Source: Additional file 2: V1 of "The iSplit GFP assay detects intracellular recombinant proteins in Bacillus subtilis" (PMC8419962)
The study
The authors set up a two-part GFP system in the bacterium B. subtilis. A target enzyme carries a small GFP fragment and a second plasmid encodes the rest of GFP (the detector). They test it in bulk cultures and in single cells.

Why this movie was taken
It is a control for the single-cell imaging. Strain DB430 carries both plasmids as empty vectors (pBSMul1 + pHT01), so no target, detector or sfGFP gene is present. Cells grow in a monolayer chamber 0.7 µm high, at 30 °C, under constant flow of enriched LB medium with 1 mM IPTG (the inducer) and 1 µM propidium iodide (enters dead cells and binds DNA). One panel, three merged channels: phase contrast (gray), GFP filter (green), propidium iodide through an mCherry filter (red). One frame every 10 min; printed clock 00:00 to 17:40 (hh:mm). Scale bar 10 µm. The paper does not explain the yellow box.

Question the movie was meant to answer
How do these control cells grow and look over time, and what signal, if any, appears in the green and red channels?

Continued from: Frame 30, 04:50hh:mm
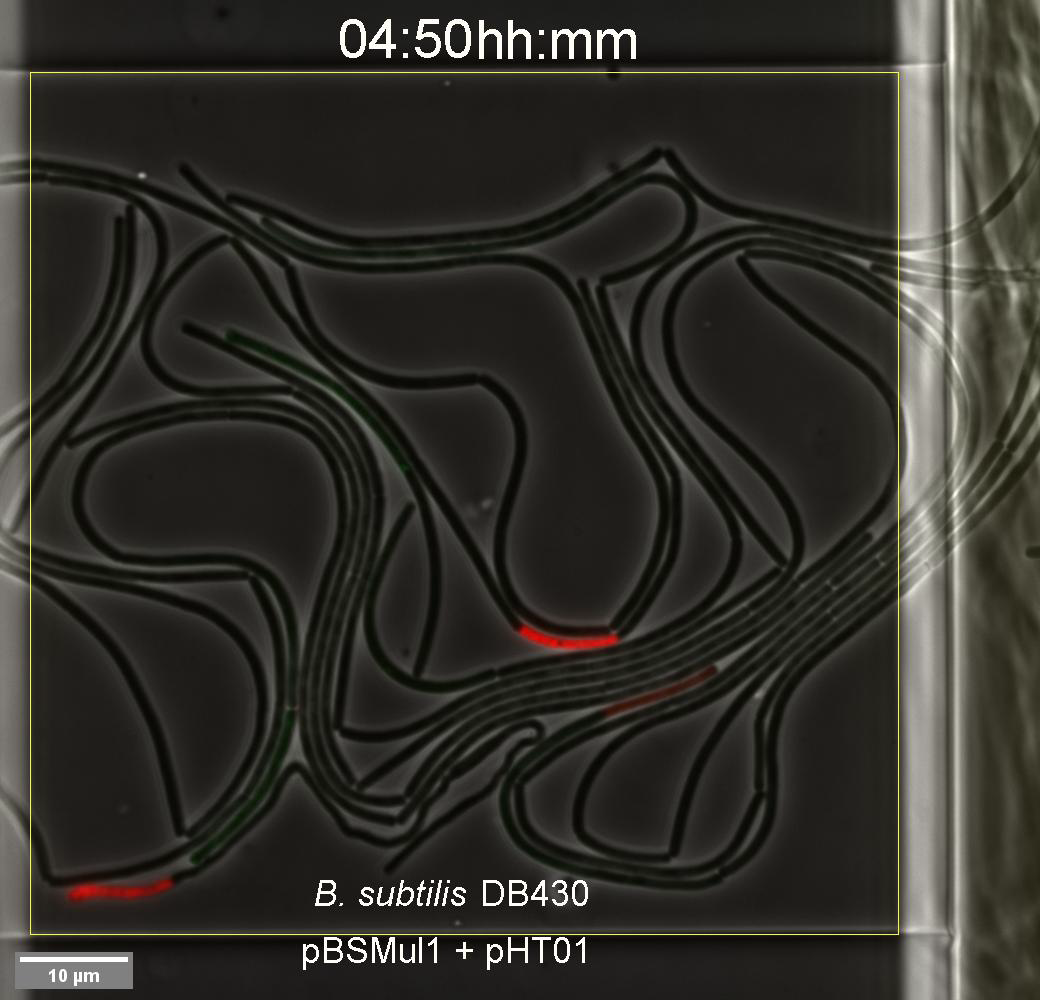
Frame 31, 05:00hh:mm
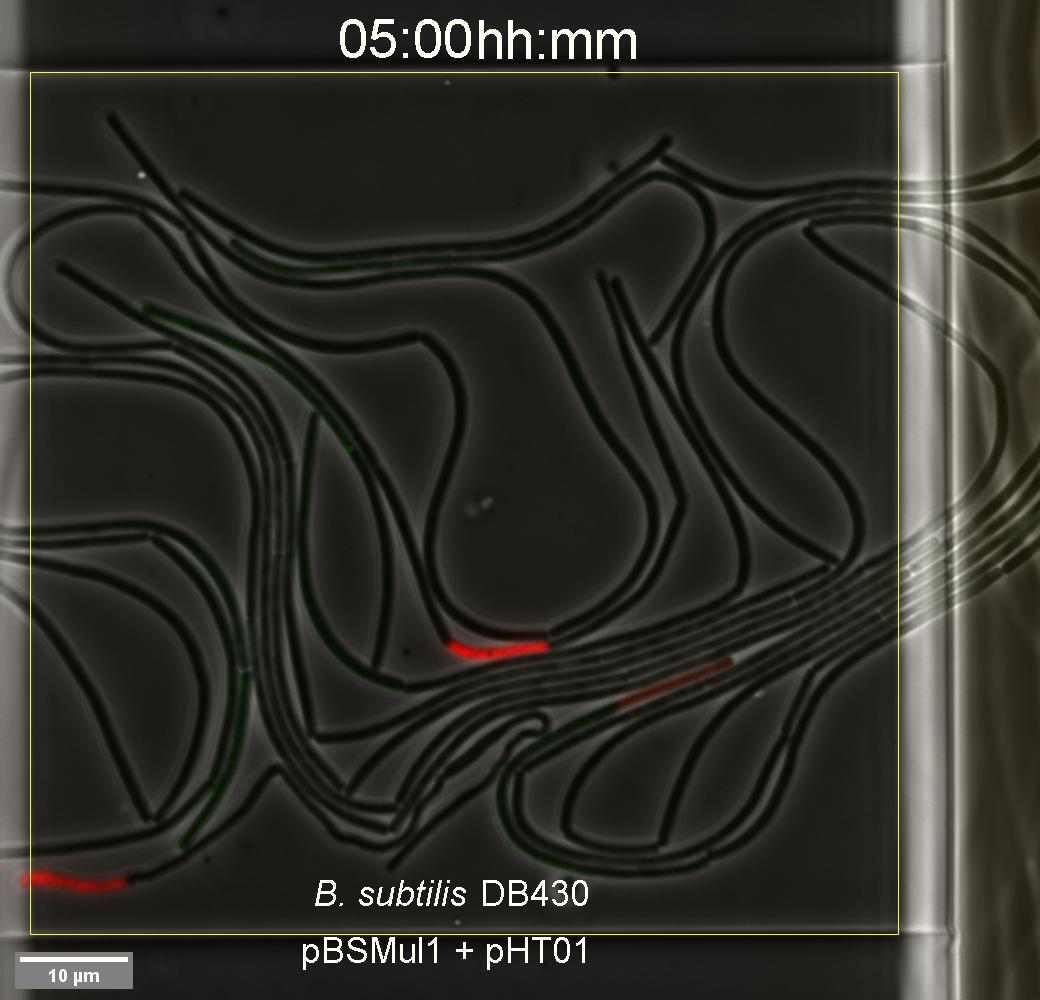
The living chains keep elongating, and another separation turns that growth into sliding. A folded junction at the end of the upper right-hand loop, closed at 04:50, is open by 05:00, and its ends already overlap by about 6–7 µm; autolysins have probably cut the shared septal wall. Ends freed earlier also pass farther beyond each other: the central pair's overlap grows from about 15 to 24 µm. Growth on both sides of a break adds to this sliding, so it outpaces the extension of any one cell.

The colony expands outward in both directions, pushing the first two dead cells about 4–6 µm one way and the third slightly the other. All three stay near 9–11 µm, and no new cell takes up propidium iodide. The upper GFP-channel segment extends from roughly 21 to 24 µm at unchanged faintness, so this autofluorescent cell or group still grows normally. Many filaments vanish from the supply channel, probably washed away by flow.

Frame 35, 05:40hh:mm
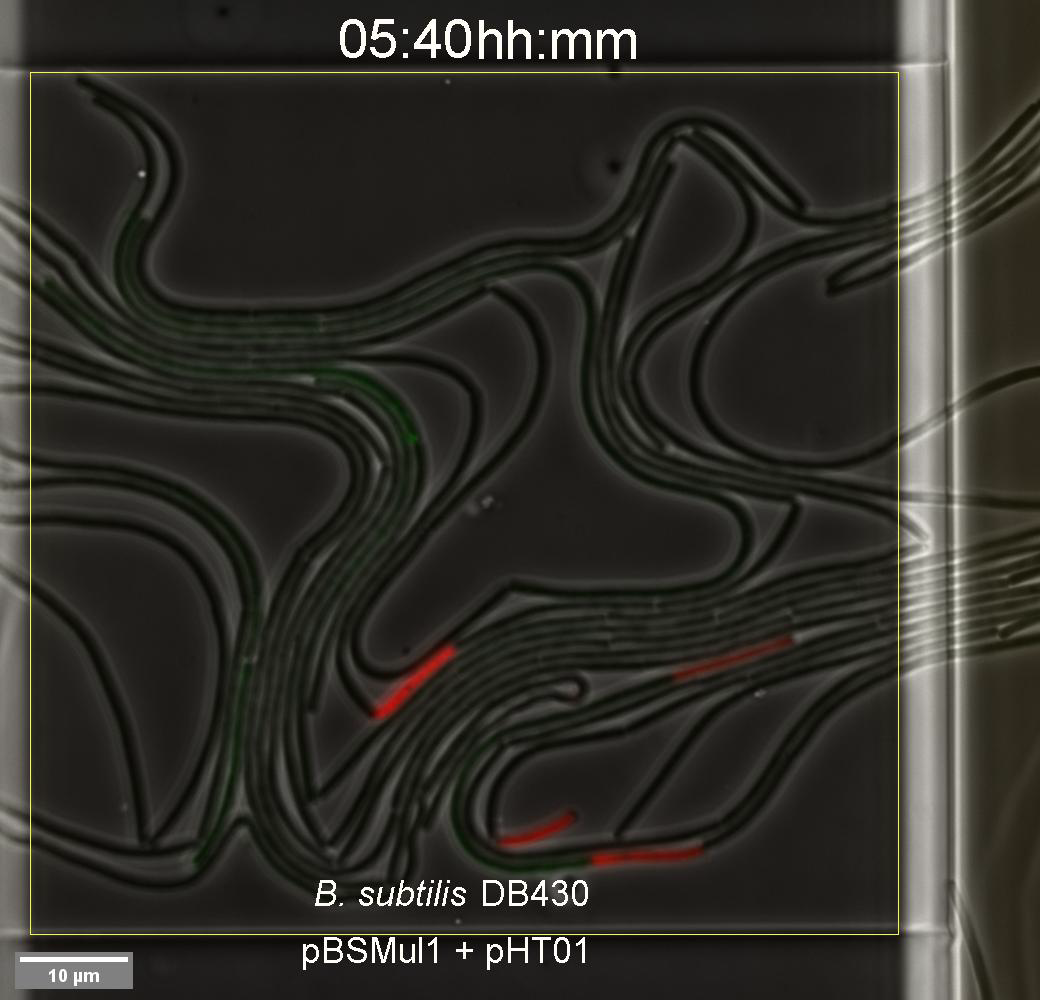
Two more cells lose membrane integrity while their relatives keep growing. In the lower loop, propidium iodide is strongest at one end of a segment by 05:20, then fills about 10 µm with sharp limits by 05:30, suggesting dye spreads through one cell or compartment before meeting septa. Beside it, a junction opens by 05:10; the freed stretch stays near 7 µm instead of approaching the 11 µm expected at a 50-minute doubling, then stains by 05:40. Its growth therefore probably stops before the dye barrier fails. This half-hour delay echoes the first death, reviving separation damage as one route, though the neighbour shows no prior break.

Living chains lengthen and align into tighter bundles, pushing the first dead cell out of view and the dim one toward the supply channel. Faint GFP-channel signal now appears in more stretches, including one beside the new dead cell, consistent with variable autofluorescence in a strain lacking GFP.

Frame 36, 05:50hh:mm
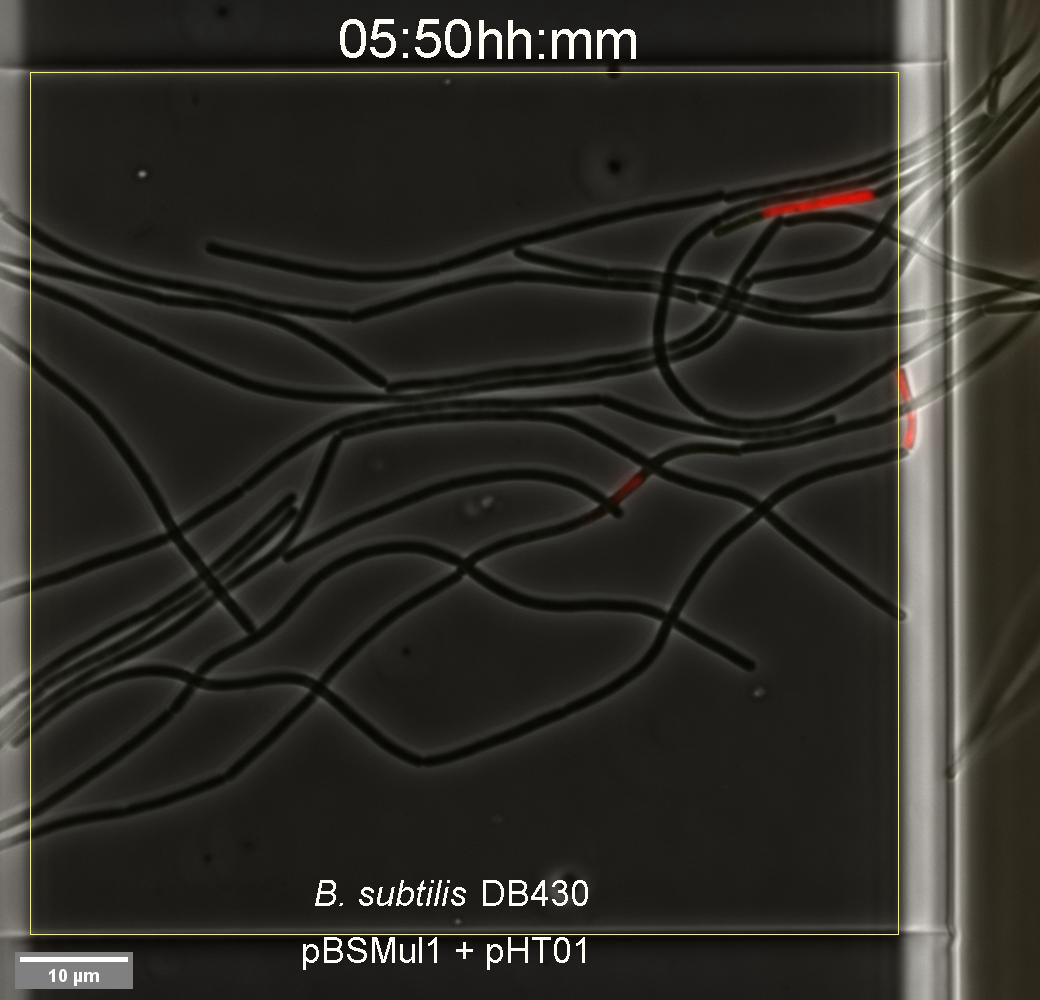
Mechanical clearance, rather than growth, reshapes the colony in this interval. At a 50-minute doubling the chains should gain only about 15% in ten minutes, yet most of the packed bundles vanish and the remaining filaments lie tens of micrometres from any recognisable earlier position. Flow in the supply channel probably pulled on protruding chains and dragged out their entangled neighbours; a pressure pulse is an alternative.

Remaining filaments now cross one another at several points, so the ceiling may have lifted enough to break the strict single layer. Most survivors remain long, phase-dark and free of propidium iodide, showing that many septal links and membranes withstood the disturbance.

Three stained segments remain, about 10, 8 and 5 µm long. The longest adjoins a faint GFP-channel stretch, resembling the lower-loop pair, but identities are uncertain; the dim 5 µm segment could be a new death. The other GFP-channel stretches are gone, probably because those autofluorescent cells washed out, although looser packing could also lower background.

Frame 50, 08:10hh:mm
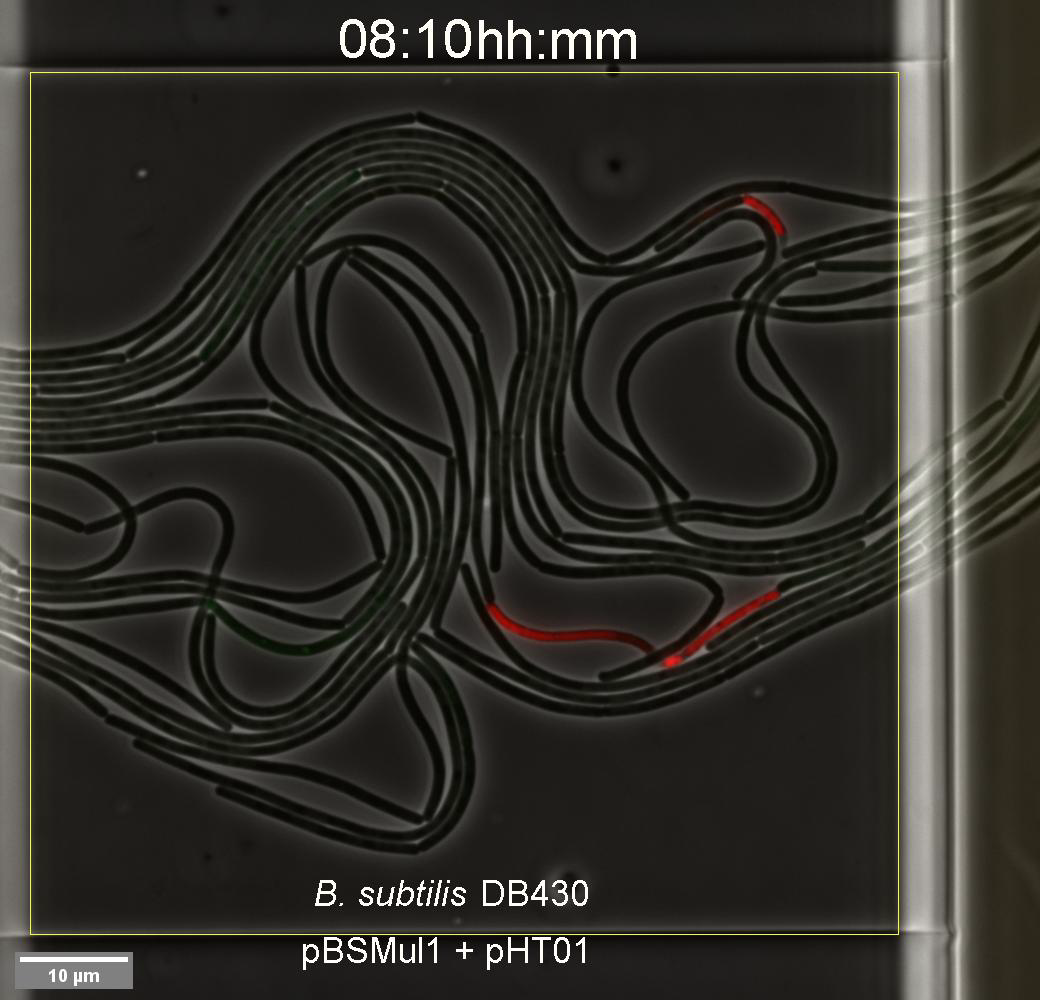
The survivors repopulate the chamber, and their growth appears to buckle whole bundles together. With chains extending into both margins, added length has little straight path, so the upper bundle rises into an arch by roughly 18 µm between 06:40 and 08:10. Cells stay linked, while further junctions open, including the lower fold by 07:40, whose ends then slide past each other.

One cell among the crossing chains probably bursts by 06:10: part of a phase-dark chain becomes a pale ghost while diffuse propidium iodide fills the pockets around it, most likely stained nucleic acid held in by neighbouring chains, and fades by about 06:40. The adjoining 5 µm segment of that chain stains faintly at 06:20 and strongly by 06:30, and its other neighbour is faint by 08:10.

The dim segment brightens by 06:10, confirming a death, and failure later involves both its neighbours. Propidium iodide is faint on either side through 07:50, then strong by 08:10 along about 17 and 12 µm. The longer flank stays near 17 µm from 07:00, so its growth stops before strong staining, and a junction at its far end opens by 07:20. Septa therefore do not guarantee neighbours' survival; shared damage or slow leakage may link these deaths.

Patchy GFP-channel signal returns faintly in unstained stretches, consistent with autofluorescence.

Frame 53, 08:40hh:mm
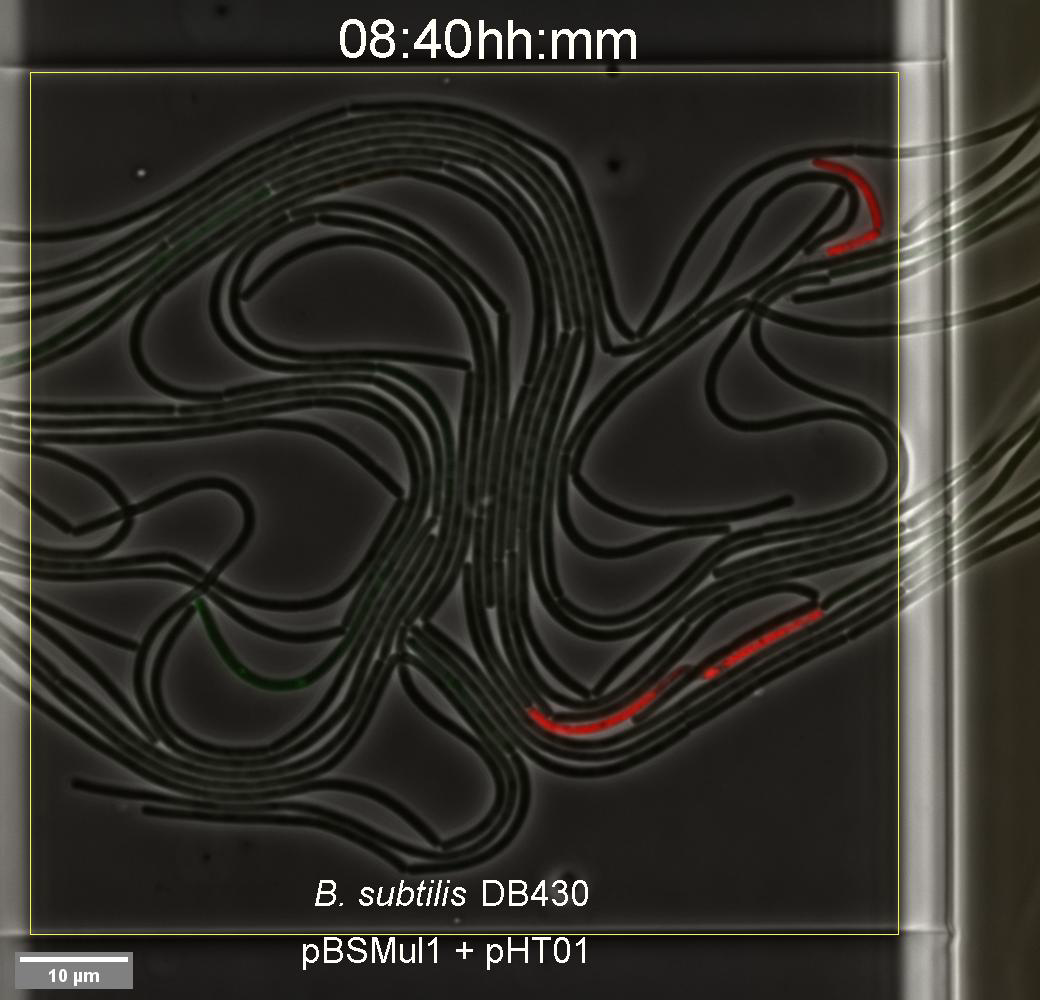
A second death now completes in the upper chain while its living relatives keep growing. The cell beside the dead 5 µm segment, faintly stained at 08:10, fills with propidium iodide by 08:30 over about 9 µm and does not lengthen. This again shows failure in adjoining cells, consistent with shared damage or slow leakage, though a common earlier stress is possible. The dead pair folds at its junction as growing chain carries it about 9 µm toward the supply channel.

The lower dead flanks stay near 17 and 12 µm while expanding bundles press them aside. Their stain turns patchier, and one end of the longer flank dims sharply, probably because DNA is degraded or lost after lysis.

In the right-hand loop a fold appears to open by 08:40. The left of the upper bundle also shifts about 10 µm after 08:30, too fast for local elongation alone; released bending or flow outside is likelier.

The faint GFP-channel segment persists unstained by propidium iodide, consistent with autofluorescence.

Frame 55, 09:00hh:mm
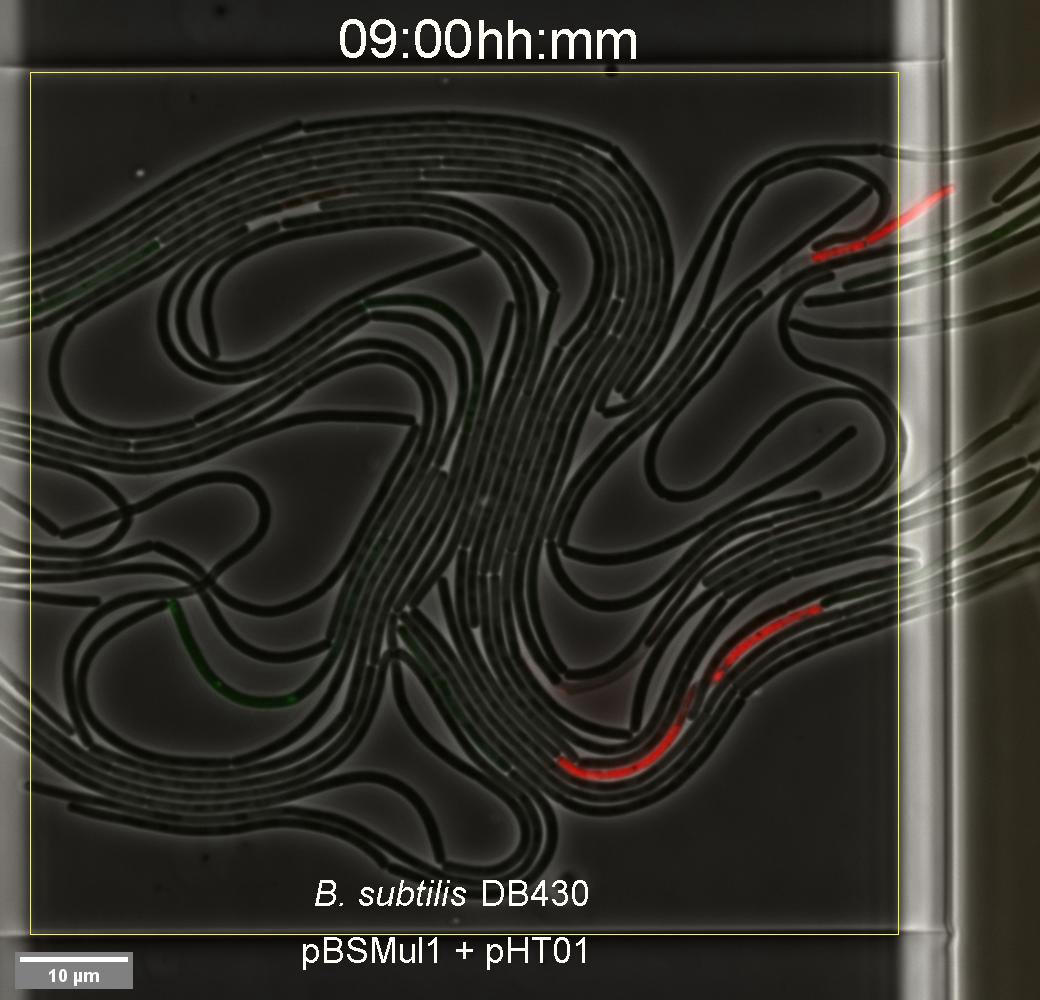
A cell in the lower loop bursts, probably spilling its DNA into the pocket between the chains. At 08:40 two phase-dark filaments run side by side there without propidium iodide. By 08:50 part of one has become a pale ghost, and diffuse propidium iodide signal fills the enclosed space. The haze persists at 09:00, so bordering cells probably trap released nucleic acid from the flow. This repeats the ghost and haze seen at 06:10, and differs from the deaths in which dye fills an intact envelope; here the wall probably failed within ten minutes. The dead chain just below could contribute, but the coinciding ghost favours fresh lysis.

The upper dead pair stays near 14 µm, frees its outer end and swings straight into the channel margin by 09:00. Its cells remain joined, so the junction outlasts death; flow probably unfolds it.

Living chains keep growing, pushing the arch's right shoulder about 8 µm outward. On the arch's other side two junctions pull apart by several micrometres as the bundle slides toward the margin, so these chains may already be under tension. Faint GFP-channel segments persist, unstained by propidium iodide.

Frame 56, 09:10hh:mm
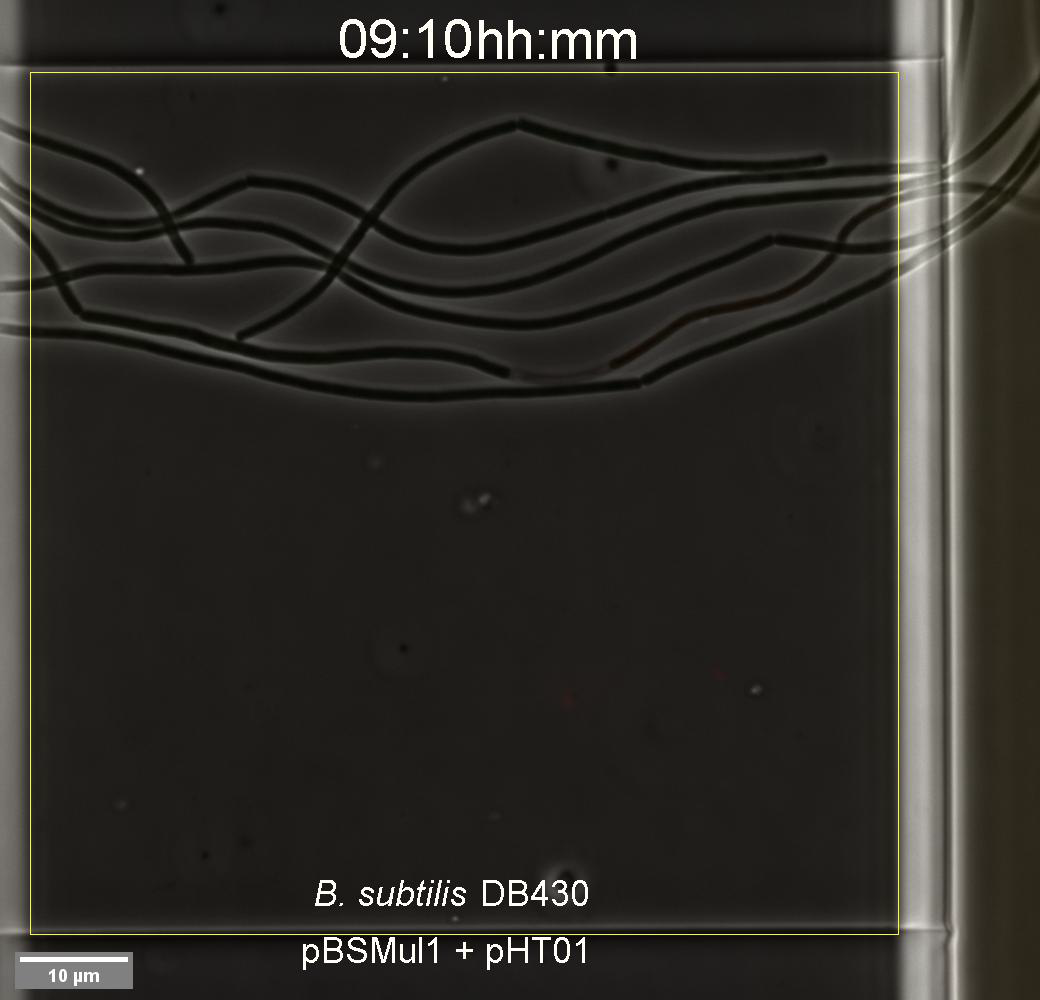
Flow probably clears the colony a second time, about 3 h 20 min after the first clearance. Growth could add only about 15% in ten minutes, yet the dense bundles are gone and roughly eight filaments now run between the two chamber margins. Their open, gently waved paths suggest pulling from outside, as growing chains again reach far enough into the channels to be dragged; a pressure pulse remains possible. Several filaments cross, so the single layer is again disturbed.

The remaining chains are mostly phase-dark without strong propidium iodide, and corners stay joined, so many septal links survive the load. One chain carries a pale, emptied cell about 10 µm long beside a faintly stained stretch: its wall still connects neighbours after contents leak out. Whether this is an earlier ghost is uncertain.

The brightly stained cells are gone, but two faint propidium iodide spots remain near the former haze and dead chain, probably nucleic acid stuck to the surface. No GFP-channel signal is visible in the survivors.

